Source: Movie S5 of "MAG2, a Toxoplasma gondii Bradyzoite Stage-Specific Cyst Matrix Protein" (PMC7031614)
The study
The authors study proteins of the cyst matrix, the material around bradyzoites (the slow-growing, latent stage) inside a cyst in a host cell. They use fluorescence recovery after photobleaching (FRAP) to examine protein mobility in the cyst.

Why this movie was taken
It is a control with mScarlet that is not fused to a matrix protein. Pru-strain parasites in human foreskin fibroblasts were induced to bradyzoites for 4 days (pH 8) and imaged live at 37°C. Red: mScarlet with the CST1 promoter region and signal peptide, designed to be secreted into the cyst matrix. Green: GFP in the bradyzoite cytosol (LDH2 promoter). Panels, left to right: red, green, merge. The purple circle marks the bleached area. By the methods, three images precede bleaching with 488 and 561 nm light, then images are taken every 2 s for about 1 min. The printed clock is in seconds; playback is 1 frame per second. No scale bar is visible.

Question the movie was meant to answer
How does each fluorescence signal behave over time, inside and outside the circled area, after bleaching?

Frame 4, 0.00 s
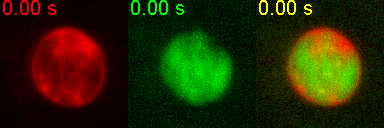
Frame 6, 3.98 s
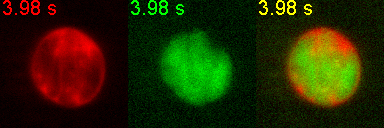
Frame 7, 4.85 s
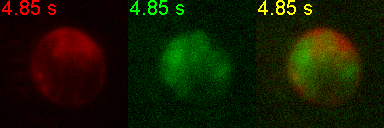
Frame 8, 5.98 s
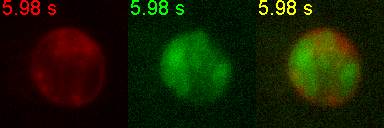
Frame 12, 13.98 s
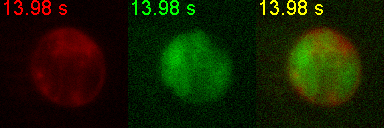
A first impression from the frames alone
Matrix protein evens out across the cyst faster than GFP evens out within one small parasite region. Frames: the cyst-wide mScarlet depletion gradient has almost gone by the first image 1.13 s after the post-bleach frame, whereas the GFP gradient, over a much shorter distance, takes about 4 s. Established: the two fluorescent proteins are similar in size. Inference: the slower GFP step may cross a bottleneck, such as a narrow cytosolic bridge, or a route obstructed by nucleus and organelles. This favours a constricted connection over open cytosol but does not prove it. The interval is coarse, and GFP dark-state recovery overlaps it.

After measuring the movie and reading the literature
Secreted mScarlet mixes faster than parasite GFP
In one Toxoplasma cyst, after part of it was bleached, a free red protein outside the parasites evened out across the cyst in about one second, while green protein inside parasites beside the bleached spot took several more seconds over a shorter distance; why the green is slower was not tested.

The cyst holds two separate spaces: the matrix, here with secreted mScarlet, and the parasite cytosol, with GFP. The reader saw red even out over the cyst sooner than green beside the target. In the one cyst where this can be tested (1 of 1), the pixels agree; the cause remains untested.

Between the post-bleach frame and the next, 1.13 s later, red near the bleach doubles (0.176 to 0.354) while the far top falls (0.573 to 0.476) at nearly constant total. About 8% of the contrast is left. A gain matched by a loss elsewhere is transport. Fused MAG1-mScarlet gains only 0.02-0.04 in that step, so photophysics is not the reason; slower red mixing is visible in tachyzoites when it occurs.

Green differs. A right-flank patch stays bright at 5.98 s, then dims with a time constant of about 4 s, and the loss balances within about 20 px. Measured in the same two spots, 8% of the red contrast and 66% of the green remain at 5.98 s. GFP dark-state recovery contaminates the first step, since distal green also rises (0.711 to 0.891), but it cannot dim a bright patch.

Similar local GFP loss is clear in 2 of 3 other green movies, S1 and S4, with fade-corrected time constants of 4.1 and 14.1 s; S2 is inconclusive. These are single spots chosen for their large loss, so no claim is made for bradyzoites in general.

Why slow? A narrow connection is plausible: day 1-6 cysts were found by GFP FRAP to hold bradyzoites joined two by two, and this cyst is at day 4. But my only shape test leans the other way in two movies: the spot broadens in S1 and S4, as spreading within one space would, and not in the main movie. With no membrane marker or scale, a neck and slow movement inside one crowded parasite are equally likely, about 42% each.

The source paper reports bulk bleached-area times of 0.88 s (red) and 1.16 s (green), not significantly different over 21 cysts, which counts against a general claim that red is faster. Fig. 3E does plot an early red plateau and slow green tail. Nothing in Fig. S3-S5 concerns FRAP. What is left as new is small: a side-by-side speed comparison in one cyst, expected for a free protein in open matrix against one enclosed in parasites.

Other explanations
1) Slow or obstructed movement within one parasite, 42%. For: spot broadens in S1 and S4 (2 of 3 usable movies); smooth flank profile. Against (inference, no scale): for a 7 um cell, tau = L^2/(pi^2 D) of 4 s needs D about 1.2 um2/s, below the 3-14 um2/s quoted for E. coli (PMC3182251 abstract); no broadening in the main movie.
2) GFP dark-state recovery, 5% as main cause of the slow step. For: GFP rises everywhere from frame 7 to 8, even distal left 0.711 to 0.891, so that first step is heavily contaminated, and part of the green contrast at frame 8 may reflect it. Against: the patch then falls by 0.12.
3) Parasite movement or focus shift, 6%. Against: drift <1 px, red in the same patch 0.400-0.425 over frames 8-14. It cannot be excluded for S2.
4) mScarlet photoswitching, <5%. Against: far red falls; MAG1-mScarlet does not level.
5) Fading under imaging light, <3% here. Against: fade-corrected spot still decays (3.7 s). It did inflate the uncorrected S1 value (8-9 s, corrected 4.1 s).

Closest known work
Nearest: PMC5477499 (opened, passages). Same: GFP FRAP in early in vitro cysts; bradyzoites connected two by two on days 1-6, lost later; tachyzoite recovery about 1 min. Differs: whole parasites bleached; no matrix reporter in the same cyst. Left as new: only the side-by-side speed of free matrix mScarlet and local parasite GFP in one cyst.
PMC5375643 (opened): GFP recovery in a bleached tachyzoite in about 20-30 s, actin dependent.
PMC6785269 (opened): mCherry transfer between basally joined parasites; mutants exchange mainly with one neighbour.
PMC3182251 (opened; numbers from abstract): GFP diffusion in E. coli.
PMC4169462 (not opened, abstract): photoswitching artefacts in FRAP.
PMC7031614 (source, opened): bulk bleached-area times for both proteins.

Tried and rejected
Withdrawn from my first version: (a) repeat in 3 of 3 other movies. In S2 the uncorrected excess (11.4) barely passes its null (up to 10.0), and after fade correction the peak moves elsewhere and drifts down over about 29 s, so S2 does not count. (b) A spread of time constants from 3.6 to 17.8 s as support for necks of differing width: corrected values are 3.7 (main), 4.1 (S1) and 14.1 s (S4), only three spots. (c) 'Keeps its shape': pattern correlation was too coarse; the width test shows broadening in S1 and S4.
Also rejected: ring averages hide the flank; the z-score search was dominated by edges and clock text (values near 48); frame-7 pattern projection is mixed with GFP dark-state recovery. Spots were chosen as the largest loss, so they are not typical of all parasites; the frame-9 hold-out limits but does not remove that bias. No diffusion coefficients: no scale.

